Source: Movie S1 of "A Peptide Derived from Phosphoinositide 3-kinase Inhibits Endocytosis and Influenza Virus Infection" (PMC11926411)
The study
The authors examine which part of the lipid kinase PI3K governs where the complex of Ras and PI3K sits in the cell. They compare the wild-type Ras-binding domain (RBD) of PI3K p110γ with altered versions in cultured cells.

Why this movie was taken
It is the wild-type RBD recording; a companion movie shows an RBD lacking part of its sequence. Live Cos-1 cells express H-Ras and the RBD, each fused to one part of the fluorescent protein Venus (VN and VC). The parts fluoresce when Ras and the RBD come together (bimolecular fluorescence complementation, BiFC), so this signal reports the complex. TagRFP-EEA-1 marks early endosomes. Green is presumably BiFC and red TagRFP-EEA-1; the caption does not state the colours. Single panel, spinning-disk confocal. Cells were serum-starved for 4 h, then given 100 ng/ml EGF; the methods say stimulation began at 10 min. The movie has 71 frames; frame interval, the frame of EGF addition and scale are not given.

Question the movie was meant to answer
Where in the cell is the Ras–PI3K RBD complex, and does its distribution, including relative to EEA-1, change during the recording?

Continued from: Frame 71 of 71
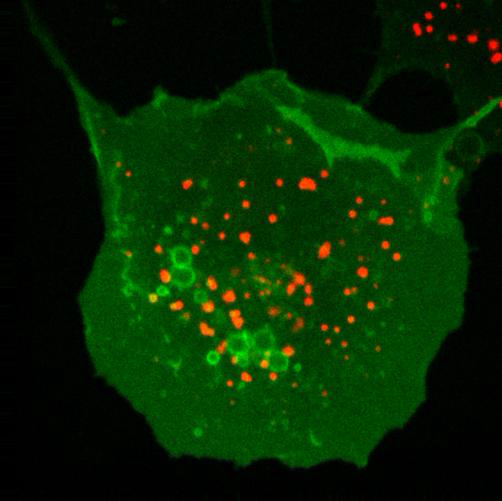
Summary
EGF normally activates Ras, which binds PI3K's RBD at membranes and helps drive actin remodelling and uptake. Times are frame numbers, as the interval is not given. At frames 1–10 the Ras-RBD complex lies mainly on plasma membrane and local ruffles, with weaker perinuclear signal, while EEA-1 marks largely separate endosomes. At frames 12–13 ruffling spreads around most of the free edge, probably in response to EGF, and peaks near frame 15. By frame 19 the complex-bearing folds are curling inward. From about frames 24–26, ruffles very probably seal into macropinosomes, whose rims gain EEA-1 as they close or within a frame or two; frame 31 shows a large example beside the lower ruffle. By frame 40, neighbouring macropinosomes are in different states, and many have lost EEA-1 while keeping complex. Several then regain it, some more than once. Local Rab5 and PI3P probably set this timing. Ruffling wanes by about frame 50. At frame 71 the large macropinosomes are clustered deep in the cell, still carrying complex but mostly without EEA-1 coats.

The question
The complex sits mainly on plasma membrane and ruffles at first, then also on macropinosomes (frames 25–71). Its overlap with EEA-1 comes in short bouts largely confined to these new vesicles. Averaged over all EEA-1 structures, BiFC above the local background roughly doubles around frames 31–46 and returns to its starting level by frames 61–71, whereas most older endosomes gain little complex. The movie answers the location question clearly for this cell. Attribution to EGF is only partial, because the addition frame is unmarked and there is no unstimulated control. In the companion recording of the shortened RBD, the signal instead fills the nucleus and cytosol and concentrates in a juxtanuclear, probably Golgi, cluster; ruffles are weak and no comparable large macropinosomes carrying complex are seen, though small BiFC spots appear late. This fits a role for the missing RBD sequence in placing the complex. But it is one cell that ruffles far less, so absence of the complex from macropinosomes cannot be separated from absence of macropinosomes. H-Ras's lipid anchor and nearly irreversible BiFC could also carry complex inward with the membrane.

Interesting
1. EEA-1 returns to macropinosomes repeatedly. The largest loses its first coat by frame 38, then is recoated around its rim at about frames 41, 44, 48, 51, 55 and weakly 60, mostly for a single frame. A lower-right ring is recoated at frames 43–46 after small EEA-1-positive vesicles press against it. Recoating is sure; its cause is not. Contact between endosomes can trigger EEA-1 recruitment in other cells (PMC10397212), but contact here does not predict each return. Test: fast 3D imaging with Rab5 and PI3P probes, with Vps34 inhibition.

2. The complex stays largely off older EEA-1 endosomes, although they often touch macropinosomes (frames 31–71). Fusion may be restricted, or complex may be diluted or sorted away, perhaps through the thin tubules clear from about frame 36. The difference is clear, its cause is a guess. Test: photoactivate H-Ras on one macropinosome and follow it, with Rab7 and recycling markers.

3. Two dark-lumened vacuoles (frames 29–31 and 54–60) have an EEA-1-rich rim but little complex, so uptake or sorting may be selective. With only two examples, confidence is low. Test: follow fluorescent dextran with a general plasma-membrane marker and BiFC.

